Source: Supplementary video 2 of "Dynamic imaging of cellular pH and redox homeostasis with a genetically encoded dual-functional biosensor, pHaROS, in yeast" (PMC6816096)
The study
The authors build pHaROS, a fusion of iLOV (fluorescence follows redox state) and the red protein mBeRFP (fluorescence follows pH), and use it to image both properties in living cells.

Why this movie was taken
It is an example of budding in the wild-type budding yeast strain BY4741 (Saccharomyces cerevisiae) carrying NLS-pHaROS, a nucleus-targeted version of the probe. The image is a pseudo-coloured ratio, so colour stands for a calculated value and not for brightness alone. The supplement's scales run from -310 to -250 for Eh (mV) and from 5.0 to above 7.4 for pH; no colour bar is visible in the frames. White outlines are drawn around the signal; they probably mark cell borders, but are not labelled. Spinning disc confocal, 30 °C, one frame every 5 min; the printed clock runs from -5 to 105 min. Single panel; no scale bar is visible.

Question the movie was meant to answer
Does the ratio signal in the nucleus change while a yeast cell buds, and if so, when and in which cell?

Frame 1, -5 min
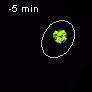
This budding yeast cell is unbudded, with a single compact nucleus. It is probably in G1 or close to the start of a new cycle, since the outline, if it marks the cell border, is one smooth oval with no bud. The outline was added as a drawn shape and sits differently around the nucleus in the companion ratio movie, which apparently shows the same cell, so where the nucleus lies within the cell is uncertain. The large vacuole of yeast, unlabelled here, may fill part of the dark remainder.

NLS-pHaROS is made in the cytoplasm and carried by importins through the nuclear pores, so signal confined to one round body shows that import is working. Small molecules such as glutathione, and protons, also cross those pores, so nuclear redox potential and pH are usually expected to be closely tied to the cytosol's. Metabolism, glutathione and thioredoxin reductases, and proton pumps hold them steady.

In other work, yeast keeps its nuclear envelope intact through mitosis: the nucleus moves to the bud neck, stretches through it and divides. The probe can therefore be followed into both mother and bud, to ask whether the nuclear environment shifts on the way.

For now the ratio is even and somewhat above the middle of the displayed range, assuming a conventional scale, giving a baseline. Its fine patchiness is probably pixel noise rather than nuclear subdomains. Without a colour bar, I cannot assign millivolts or pH.

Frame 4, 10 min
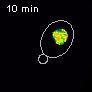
The cell has committed to division and is building a bud, which supports the earlier reading that it was close to a new cycle. The outlines show no bud at 0 min, a tiny one at 5 min and a wider one at 10 min. The mother is drawn with one fixed shape, so it cannot show whether she grows too. In other work, G1 cyclin-Cdk1 activity triggers Cdc42 to polarise at one cortical site. Actin cables then deliver secretory vesicles there, supplying membrane and wall enzymes, and a septin ring marks the future neck.

The nucleus remains a single body in the mother, and the bud has no detectable nuclear signal, as expected well before nuclear division. The nuclear signal has grown by about a quarter in area since -5 min, which fits nuclear growth through continued import, although focus could contribute. DNA replication usually begins around now, but this probe cannot show it.

The nuclear ratio is high at 0 min, mixed at 5 min and mostly high-intermediate again at 10 min, so it shows no sustained shift with bud emergence. Steep differences within one nucleus are probably noise, since small redox molecules and protons should equilibrate across it within seconds.

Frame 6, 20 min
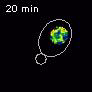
The cell is still in its small-budded phase, adding surface to the bud: the bud's outline is unchanged at 15 min and wider at 20 min. The nucleus stays undivided in the mother, with no signal in the bud. How far it lies from the neck cannot be judged, because the outline is placed inconsistently around it. By timing, the cell is probably in S phase.

The nucleus appears to be enlarging. Its signal covers about a quarter more area than at 10 min and over half as much again as at -5 min, in a rise spread over several frames. In other work, the yeast nucleus roughly doubles its volume between G1 and S phase (PMC5201014), so growth is plausible. The last step, from 15 to 20 min, is the steepest, and a different optical section may have added to it.

The nuclear ratio drifts lower, from mostly high-intermediate at 10 min to mixed and then lower values, assuming a conventional scale. That would mean a more reducing nucleus if this is Eh, or a more acidic one if pH. The fall is only a little larger than earlier frame-to-frame swings, and patchiness persists, so a cell-cycle-linked shift remains tentative.

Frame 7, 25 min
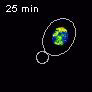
The cell keeps channelling growth into its bud: the bud outline widens by 10–20% in 5 min, perhaps half again in volume if it is near-spherical. Actin-guided secretion is probably still adding membrane and wall there.

The nucleus remains one body in the mother, and the bud has no nuclear signal. The nucleus lies closer to the neck in this frame, but the outline moved while the nuclear signal did not. The companion ratio movie, apparently of the same cell, shows no such step, so this is probably redrawing rather than Kar9-guided pulling toward the bud. The nuclear signal is narrower but longer than at 20 min, with nearly the same area, so the nucleus has kept its enlarged size while its shape changed slightly.

The nuclear ratio falls again, with low values occupying more of one flank while other regions stay intermediate or higher. Blocky, sharp-edged patches make this poor evidence for a gradient within the nucleus. The average over the whole nucleus has now fallen in each frame since 10 min, which makes a real drift toward a more reducing (or more acidic) state more likely, though still unproven.

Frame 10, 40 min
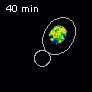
The cell keeps sending its growth into the bud. The bud outline widens at every time point, by about a third since 25 min, which would slightly more than double its volume if it is near-spherical. In other work, rising Clb-Cdk1 activity switches secretion from the bud tip to the whole bud surface. That cannot be tested here, because the bud is drawn as a circle and its true shape is not visible.

The nucleus stays a single rounded body in the mother, no clearly nearer the neck. With a medium bud and an undivided nucleus, the cell is probably in late S or G2.

The nuclear ratio reaches its lowest at 30 min, ending a fall that ran over four successive intervals, then climbs over 35 and 40 min to mostly intermediate and high-intermediate. The downward drift was therefore an excursion that reversed, not a lasting change. Its size is about three times the largest swing before 10 min and it built up step by step, so frame noise alone explains it poorly. It could be a reducing (or acidic) excursion buffered back. The companion ratio shows no matching dip at 30 min, which argues against a simple loss of focus, but one cell cannot tie it to S phase.

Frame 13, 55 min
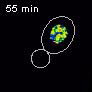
The cell is still enlarging its bud while holding off nuclear division. The bud outline widens by 10–15% in 15 min, or roughly 40–50% more volume if it is near-spherical. That is slower than the previous 15 min, although outline redrawing limits how far the rate can be trusted.

The nucleus remains one undivided body in the mother, no closer to the neck and unchanged in area, and the bud still has no nuclear signal. The cell is probably in G2 or early mitosis. In other work, a short spindle can already sit inside such a nucleus, awaiting alignment at the neck and anaphase, but this probe would not show it. The lobed shape at 45 min is gone by 50 min, so it was not the start of division.

The nuclear ratio slips from its 40 min level to intermediate, then becomes mixed. Low and high patches change place between frames, so noise is likelier than a sustained redox (or pH) shift before mitosis.

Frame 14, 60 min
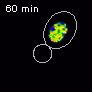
The nucleus is probably beginning to be positioned for division. It now lies closer to the neck, with the gap between its near edge and the neck roughly halved, and it has become elongated and two-lobed, with one lobe pointing at the bud. In other work, Kar9-linked astral microtubules and then cortical dynein pull the spindle poles toward the neck, deforming the intact envelope as the spindle aligns. Here the whole outline also shifted, so some of the approach may be misregistration, and the lobing at 45 min was transient. The shape change along the mother-bud axis makes real movement likelier this time.

The nucleus has not entered the bud, whose outline has stopped widening over this interval.

The nuclear ratio is now more uniform and mostly high-intermediate, with the highest patches in the lobe near the neck. That would mean a more oxidising (or more alkaline) nucleus, but it resembles the level at 40 min, so a link to mitosis is tentative.

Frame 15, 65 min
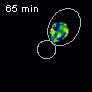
The nucleus has reached the bud neck, strengthening the case for mitotic positioning: its near edge tapers to the neck, closing the gap left at 60 min. In other work, astral microtubules and cortical motors hold the spindle there, so that anaphase drives one chromosome set into the bud. The taper probably reflects pulling on the envelope near a spindle pole. However, both cell outlines shifted while the nuclear signal barely moved in the field, so redrawing could exaggerate the approach.

The two lobes seen at 60 min have merged into a broader, rounded body, so that shape was not lasting elongation. No nuclear signal has entered the bud, whose outline size is unchanged.

The nuclear ratio falls from mostly high-intermediate to a mix of intermediate and low, with one small high patch. A more reducing (or more acidic) nucleus is possible, but the patchiness and the similar dip at 30 min keep any link to neck arrival tentative.

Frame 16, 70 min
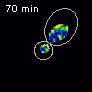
The cell is dividing its nucleus: for the first time the bud contains nuclear signal, a compact body just inside the neck, while the larger mother part still tapers to the other side. This supports the neck positioning inferred at 65 min. The bud was empty 5 min ago, so entry was rapid, as expected for anaphase. In other work, spindle elongation and dynein pulling drive chromosomes and nucleoplasm through the neck inside an intact envelope, so imported probe travels with them. The two bodies look separate, but a thin or out-of-focus bridge probably still joins them. The bud's share is only about half as wide as the mother's, suggesting transfer is incomplete, and DNA segregation itself is not visible.

The nuclear ratio keeps falling as the nucleus divides. The mother part has dropped in two steps since 60 min, to about the level of the 30 min low, and the bud part is similarly low and mixed, with no clear mother-bud difference. A nucleus that is more reducing (or more acidic) as it enters the bud is now a reasonable reading. The 30 min dip happened without division, so the link to anaphase is not established. Within the mother part, low values fill the neck-facing half and higher ones the far side. A gradient this steep would be hard to sustain in one nucleoplasm, so that pattern is probably noise.

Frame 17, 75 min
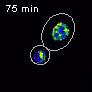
The cell is in late anaphase or just past it, driving its two nuclear masses apart. Their centres are now about half again as far apart as at 70 min, a measure that does not depend on the shifting outlines. The mother nucleus has lost its taper and rounded up well away from the neck, while the bud's has moved deeper into the bud. In other work, spindle elongation pushes the poles apart and a long envelope tube still joins the two nuclei in late anaphase (PMC5201014), before it pinches in two. No bridge is visible, but a thin or out-of-focus one could remain.

The bud's nuclear signal is wider and the mother's narrower, supporting the earlier view that nucleoplasm transfer was incomplete, although focus could contribute.

The nuclear ratio stays low in both compartments. The mother nucleus remains near its 70 min level, so the low state has now lasted from 65 to 75 min, through neck arrival and division. The bud nucleus reads somewhat lower still, lowest on its far side, but the two are alike away from their rims and the bud's includes a sharp high patch. The shared low is therefore better supported than a distinct daughter state. It would mean more reducing (or more acidic) nuclei, probably through nucleoplasm or cytoplasm they still have in common.

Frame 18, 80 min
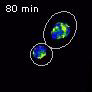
The cell has stopped driving its nuclei apart. Their centres are no farther apart than at 75 min (slightly closer, if anything), so the fast separation between 70 and 75 min has ended. Both nuclei are compact and unbridged, one per compartment, which fits late anaphase or telophase. In other work, the mitotic exit network then lowers Cdk1 activity, and the spindle disassembles before the septin-marked neck closes; none of that is visible here.

The bud outline is about 15% wider, suggesting renewed bud growth. That would imply roughly 50% more volume in 5 min, so redrawing probably accounts for part of it.

Both nuclei still read low: the mother's has not recovered from the fall that began at 65 min, and the bud's is mostly low. The bud nucleus is the lower of the two for a second frame, by a modest margin, so a more reducing (or more acidic) daughter is only weakly supported on top of the shared low. The lowest values on the bud nucleus's far side have eased and its high patch has moved to another edge, so those local patterns look like noise.

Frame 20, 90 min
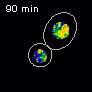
The mother nucleus comes out of its low-ratio state while the bud's does not, and this is what separates the two. The mother's ratio jumps by 85 min from low to mostly high-intermediate, about its level before neck arrival, and holds there with a large high region at 90 min. The bud nucleus stays mostly low to intermediate. Individual patches keep moving and are probably noise, but the whole-nucleus difference is now more than twice that at 75 or 80 min, strengthening the tentative earlier reading.

This would mean that the mother returns to a more oxidising (or more alkaline) state first. In other work, mothers retain oxidised proteins, and the proton pump Pma1 is sparse in buds, whose cytosol is more acidic even before cytokinesis (PMC4175738), so either readout is plausible. Small molecules should equalise quickly through an open neck, so a lasting difference may mean the neck is closing; weaker bud signal or focus could also contribute.

The nuclei drift only slightly farther apart as the bud's becomes central, consistent with mitotic exit. The bud outline widens by about 5%, so the bud probably continues to grow.

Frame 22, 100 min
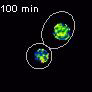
The bud is still growing while its nucleus stays separate from the mother's. The bud outline widens by about 9% (roughly 30% more volume if near-spherical). The bud's nuclear signal also covers about a tenth more area. In other work, nuclear volume scales with cell volume, partly through continued import, although focus could also explain it here. The nuclei show no net separation, consistent with completed anaphase. The cell is probably in mitotic exit or early G1, but cytokinesis is not visible.

The mother-bud ratio difference is less stable than I suggested at 90 min: it nearly disappears at 95 min, when the bud nucleus becomes mostly high apart from a low band, then returns more weakly at 100 min. Both nuclei fall from their 95 min levels, the mother's to intermediate and the bud's to mixed. Shared cytoplasm or a common metabolic change could link them, but so could focus or noise, so a distinct daughter redox (or pH) state remains unproven.

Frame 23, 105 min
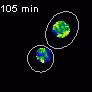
The mother and bud have probably completed cytokinesis and begun to separate. Until 100 min their outlines shared a border, but now each has its own, with a narrow gap at the former neck. In other work, an actomyosin ring and chitin septum close the neck, then the daughter's Ace2 programme makes enzymes that digest the septum. However, both outlines are drawn on and shifted while the nuclei stayed equally far apart, so redrawing could create the gap.

The daughter's outline is about 4% wider, still smaller than the mother's, and her nuclear signal covers about a fifth more area than 5 min ago, while the mother's is nearly unchanged. Nuclear growth is plausible, though focus could contribute. In other work, smaller daughters spend longer in G1, growing until Whi5 inhibition is overcome.

The daughter nucleus again has mostly low ratios, whereas the mother's is intermediate. The daughter has read lower in every frame from 75 min, although hardly so at 95 min, and a closed neck would help sustain that. Looking back, bud emergence brought no sustained change, but the mother nucleus read low from 65 to 80 min, as it reached the neck and divided, and recovered by 85 min. A more reducing (or more acidic) phase around nuclear division is therefore suggestive in this one cell, as is the later lag of the daughter.

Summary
A budding yeast cell directs growth into a bud and then sends part of its divided nucleus there, and this cell follows that programme. It is unbudded at -5 and 0 min, and a bud appears at 5 min and enlarges, as expected if polarised secretion feeds it. The mother is drawn with one fixed shape, so her own growth cannot be judged. Imported NLS-pHaROS keeps the nucleus visible throughout, in line with the closed mitosis known in yeast. The nucleus enlarges by over half in area by 20 min. It nears the neck at 60 min and reaches it at 65 min, probably drawn by astral microtubules and cortical motors. Nuclear signal enters the bud by 70 min, the two bodies move apart by 75 min, and separation stops by 80 min, which fits anaphase ending. The mother's nuclear ratio is low from 65 to 80 min and recovers by 85 min, while the daughter's mostly stays low. The daughter keeps growing, and a gap between the outlines at 105 min suggests cell separation.

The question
The movie answers this partly: the ratio does change. No sustained shift accompanies bud emergence (5–10 min). The nuclear ratio then falls stepwise from 10 min to a low at 30 min and recovers by 40 min. It falls again at 65 min, as the nucleus reaches the neck, stays low through nuclear entry and separation, and recovers in the mother by 85 min. The daughter nucleus reads lower than the mother's in every frame from 75 min, most clearly at 85, 90 and 105 min and barely at 95 min. On a conventional scale these are more reducing phases if this is Eh, or more acidic ones if pH. File order makes this the Eh movie. The companion ratio movie, apparently of the same cell, does not follow the same time course, which argues against a simple focus artefact. However, in the supplement's Eh movie of a cell unable to enter M phase, the ratio also swings widely without nuclear division. With one cell, shifting patches and no colour bar, the link to mitosis stays suggestive.

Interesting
1. The bud gains much of its volume around and after nuclear division. Its outline is nearly half again as wide at 105 min as at 65 min, about threefold in volume if near-spherical, after a pause around 55–70 min. Mitosis may be a major growth phase for daughters. Moderately sure, since the outlines are drawn on; test with a plasma-membrane marker, a spindle marker and 3D volumes.

2. The nucleus grows mainly before division: its area rises by over half between -5 and 20 min, then stays level apart from a dip at 35 min until about 55 min. In other work, yeast nuclear volume doubles between G1 and S phase (PMC5201014), so this may be early-cycle growth. Fairly unsure, because focus and threshold affect area; test with a nuclear-envelope marker, z-stacks and an import-blocked mutant.

3. The daughter nucleus reads lower here, yet in the companion ratio movie it mostly reads higher than or equal to the mother's. If that one is pH, this daughter is more reducing without being more acidic, unlike the acidic bud cytosol reported elsewhere (PMC4175738). Low confidence, since both ratios come from one cell and probe; test in many cells with separate pH and redox probes, faster imaging and a septin or ring marker to time neck closure.

